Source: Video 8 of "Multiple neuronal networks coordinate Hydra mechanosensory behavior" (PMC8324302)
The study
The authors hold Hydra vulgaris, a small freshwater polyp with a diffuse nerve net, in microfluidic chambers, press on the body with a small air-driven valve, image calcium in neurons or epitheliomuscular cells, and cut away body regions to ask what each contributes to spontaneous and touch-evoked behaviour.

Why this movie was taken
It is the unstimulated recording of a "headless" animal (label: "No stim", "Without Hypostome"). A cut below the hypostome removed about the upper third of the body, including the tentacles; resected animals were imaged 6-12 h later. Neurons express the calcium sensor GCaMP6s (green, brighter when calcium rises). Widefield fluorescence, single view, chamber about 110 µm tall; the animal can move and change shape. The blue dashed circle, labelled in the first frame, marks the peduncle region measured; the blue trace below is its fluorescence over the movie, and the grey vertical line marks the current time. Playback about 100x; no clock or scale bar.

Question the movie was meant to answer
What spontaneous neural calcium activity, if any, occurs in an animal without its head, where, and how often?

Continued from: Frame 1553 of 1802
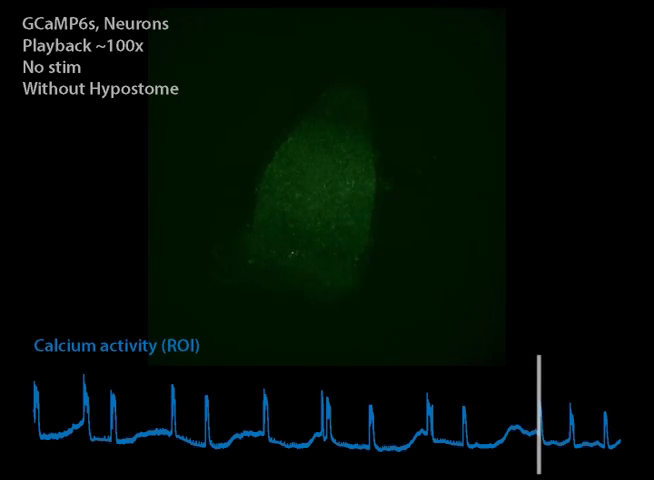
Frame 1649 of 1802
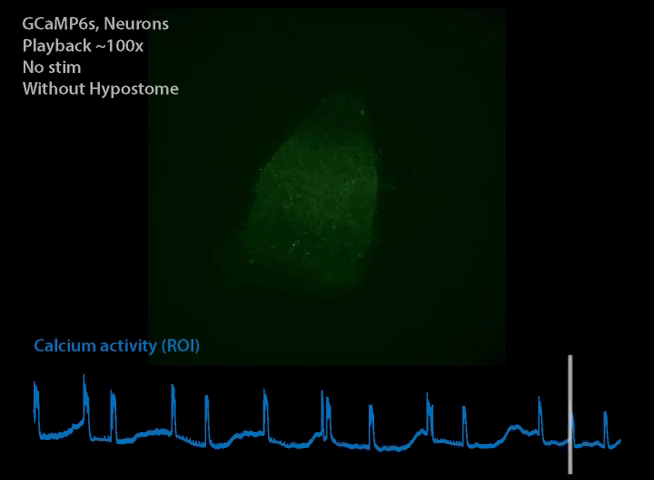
The peduncle network fired a twelfth burst and stopped quickly, and is now starting a thirteenth after a short silence, close to the gaps before the third and fifth bursts. So a short gap directly follows the longest one, and the timing remains irregular without the head. The twelfth burst lit dozens of outer-peduncle neurons, and the trace records it as an early peak that decays over about a dozen frames. It met a long, relaxed body: the animal lost nearly a tenth of its length, the column broadened and the cut end was drawn in, as expected when ectodermal muscle is driven from a stretched state.

The animal regained little length afterwards, and the measured signal stayed low without a large swell, so again a burst does not need prior elongation.

At this onset a single outer-peduncle neuron is lit with GCaMP6s while its neighbours remain dark. It may be among the first cells recruited, the brightest, or a cell flashing on its own, as a few did in earlier silences; one frame cannot identify a pacemaker.

Cut-end neurons brightened briefly as the twelfth burst ended and flickered again while the peduncle was silent, supporting independent local activity.

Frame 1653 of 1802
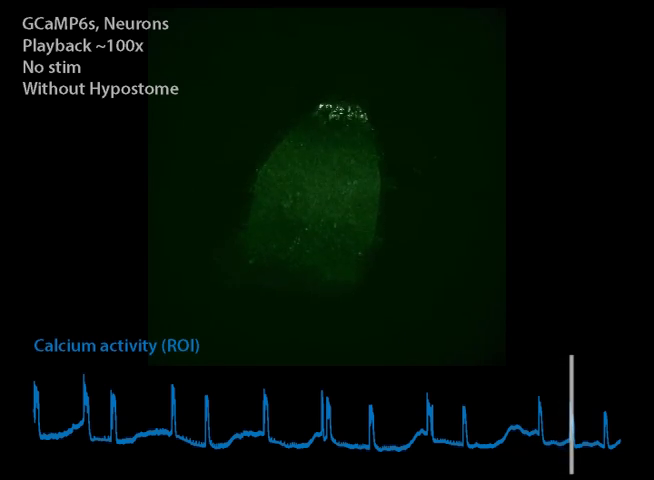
The peduncle network has turned its thirteenth event into a collective burst: within four frames, one lit neuron has become dozens across the outer peduncle, all reporting raised calcium through GCaMP6s. The early cell lay at one edge of the region that is now active, while some of the brightest neurons are at the opposite edge. That makes "simply the brightest cell" a weaker explanation. Early recruitment is plausible, but it does not identify a pacemaker: isolated peduncle cells flashed in earlier silences without starting a burst, and the spread itself is unresolved. In other animals, peduncle neurons coupled by gap junctions have been proposed as the contraction pacemaker [PMC3882753], which such near-simultaneous recruitment would fit.

Muscle is beginning to respond. The peduncle is drawn slightly inward and the adjoining column bulges a little wider, while the cut end hardly moves, as expected from an animal that had regained little length. The zone between the lit peduncle and the column again stays mostly dark.

A small group of cut-end neurons, which had flickered up just before, dims as the peduncle fires. At earlier onsets such neurons brightened about as often as they dimmed, so independent flicker is likelier than suppression.

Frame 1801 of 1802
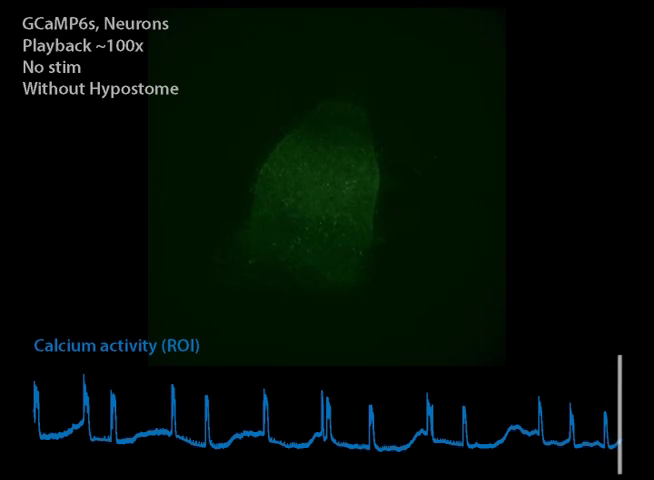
The peduncle network stopped its thirteenth burst promptly, rested for a short interval, and fired a fourteenth that is also over. Around frames 1757 to 1765 the outer-peduncle neurons lit together with GCaMP6s, and a few scattered column neurons flashed a frame or two after them, as at earlier bursts. The peduncle, which had eased outward beforehand, was slightly drawn in and is now extending again, as expected from a brief ectodermal contraction. The last two bursts are among the weaker ones, through weaker firing or bleaching of GCaMP6s.

The column stayed short throughout, and the final upturn in signal comes without a peduncle flash, as the peduncle extends. Cut-end neurons are now much dimmer than at the start, through less activity, bleaching or loss of focus.

Overall, the headless animal generated fourteen irregular events without stimulation, concentrated in the outer peduncle. The hypostome is therefore not required for this activity or for recurring contraction and elongation. Whether its loss changes their rate needs comparison with intact animals. The pacemaker's position remains unresolved here, although other work places it in gap-junction-coupled peduncle neurons [PMC3882753].

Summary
Without its head, the Hydra still alternated between burst firing and quiet, sometimes lengthening in between. Peduncle neurons reported shared calcium rises through GCaMP6s in fourteen events, the first already under way at frame 1 and the last near frame 1755. Dozens of cells went from undetectable to bright within four frames (425-429, 1029-1033, 1209-1213), then darkened almost together, as expected of a coupled contraction-burst network. Scattered column neurons flashed with many bursts, peaking a few frames after the peduncle; other work describes a body-column contraction circuit that joins the peduncle circuit after its first spike [PMC8144215].

Firing preceded most of the shortening (525-541, 709-713), supporting drive to lengthwise ectodermal muscle, although these data are correlational. A long body lost up to about a sixth of its length (second burst), an already short one only about 4-5% (after 1033, 1321). The animal lengthened in several longer silences, early before frame 425 but late before frames 885 and 1209, perhaps with endodermal help. The measured signal swelled and fell with these shape changes without a collective flash, so it probably includes tissue movement. Cut-end neurons flickered without a consistent relation to the bursts.

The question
The movie answers this clearly for this animal's collective bursts and partly for other activity. Spontaneous bursts recur, concentrated in the outer peduncle (frames 429, 1033, 1213, 1653), with sparse column neurons joining. The trace gives fourteen events in 1,802 frames, with onsets separated irregularly by roughly 15 to 235 frames. The timed stimulus train in the companion headless recording gives about 3.3 seconds per frame, so, if this movie shares that scale, this is about fourteen events in 98 minutes. The companion recording of an intact animal shows about fifty signal peaks in the same number of frames, consistent with slower bursting after head loss, but one animal of each cannot establish that. Cut-end and mid-column cells also flicker individually, but focus and movement prevent a reliable count. The pacemaker is not located here, although gap-junction-coupled peduncle neurons have been proposed [PMC3882753].

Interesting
1. Lengthening can lag burst ending by more than half the silence (713-885, 1033-1209). A separately timed elongation drive may recruit endodermal muscle. Moderately sure of the lag, less of its cause. Test by imaging endodermal calcium with tracked body length, then ablating elongation-linked neurons.

2. Small pulses, roughly nine frames (about 30 seconds) apart where clearest, ride on the measured baseline after several bursts, most visibly the fourth, sixth and tenth, without visible flashes. They could be a rhythmic-potential network in the peduncle or slight tissue movement. Low confidence. Test with faster, higher-magnification imaging, single-cell tracking and a calcium-insensitive reference fluorophore.

3. Single or few outer-peduncle cells sometimes light alone: around 93-109 and 645 they faded without a burst, while at 1649 one preceded a burst by a few frames. Isolated firing may usually fail to recruit the coupled network, or these cells may belong to another one. Moderately sure of the flashes, unsure of their role. Test by tracking single cells at high frame rate through many silences, then exciting single peduncle neurons and asking when a burst follows.

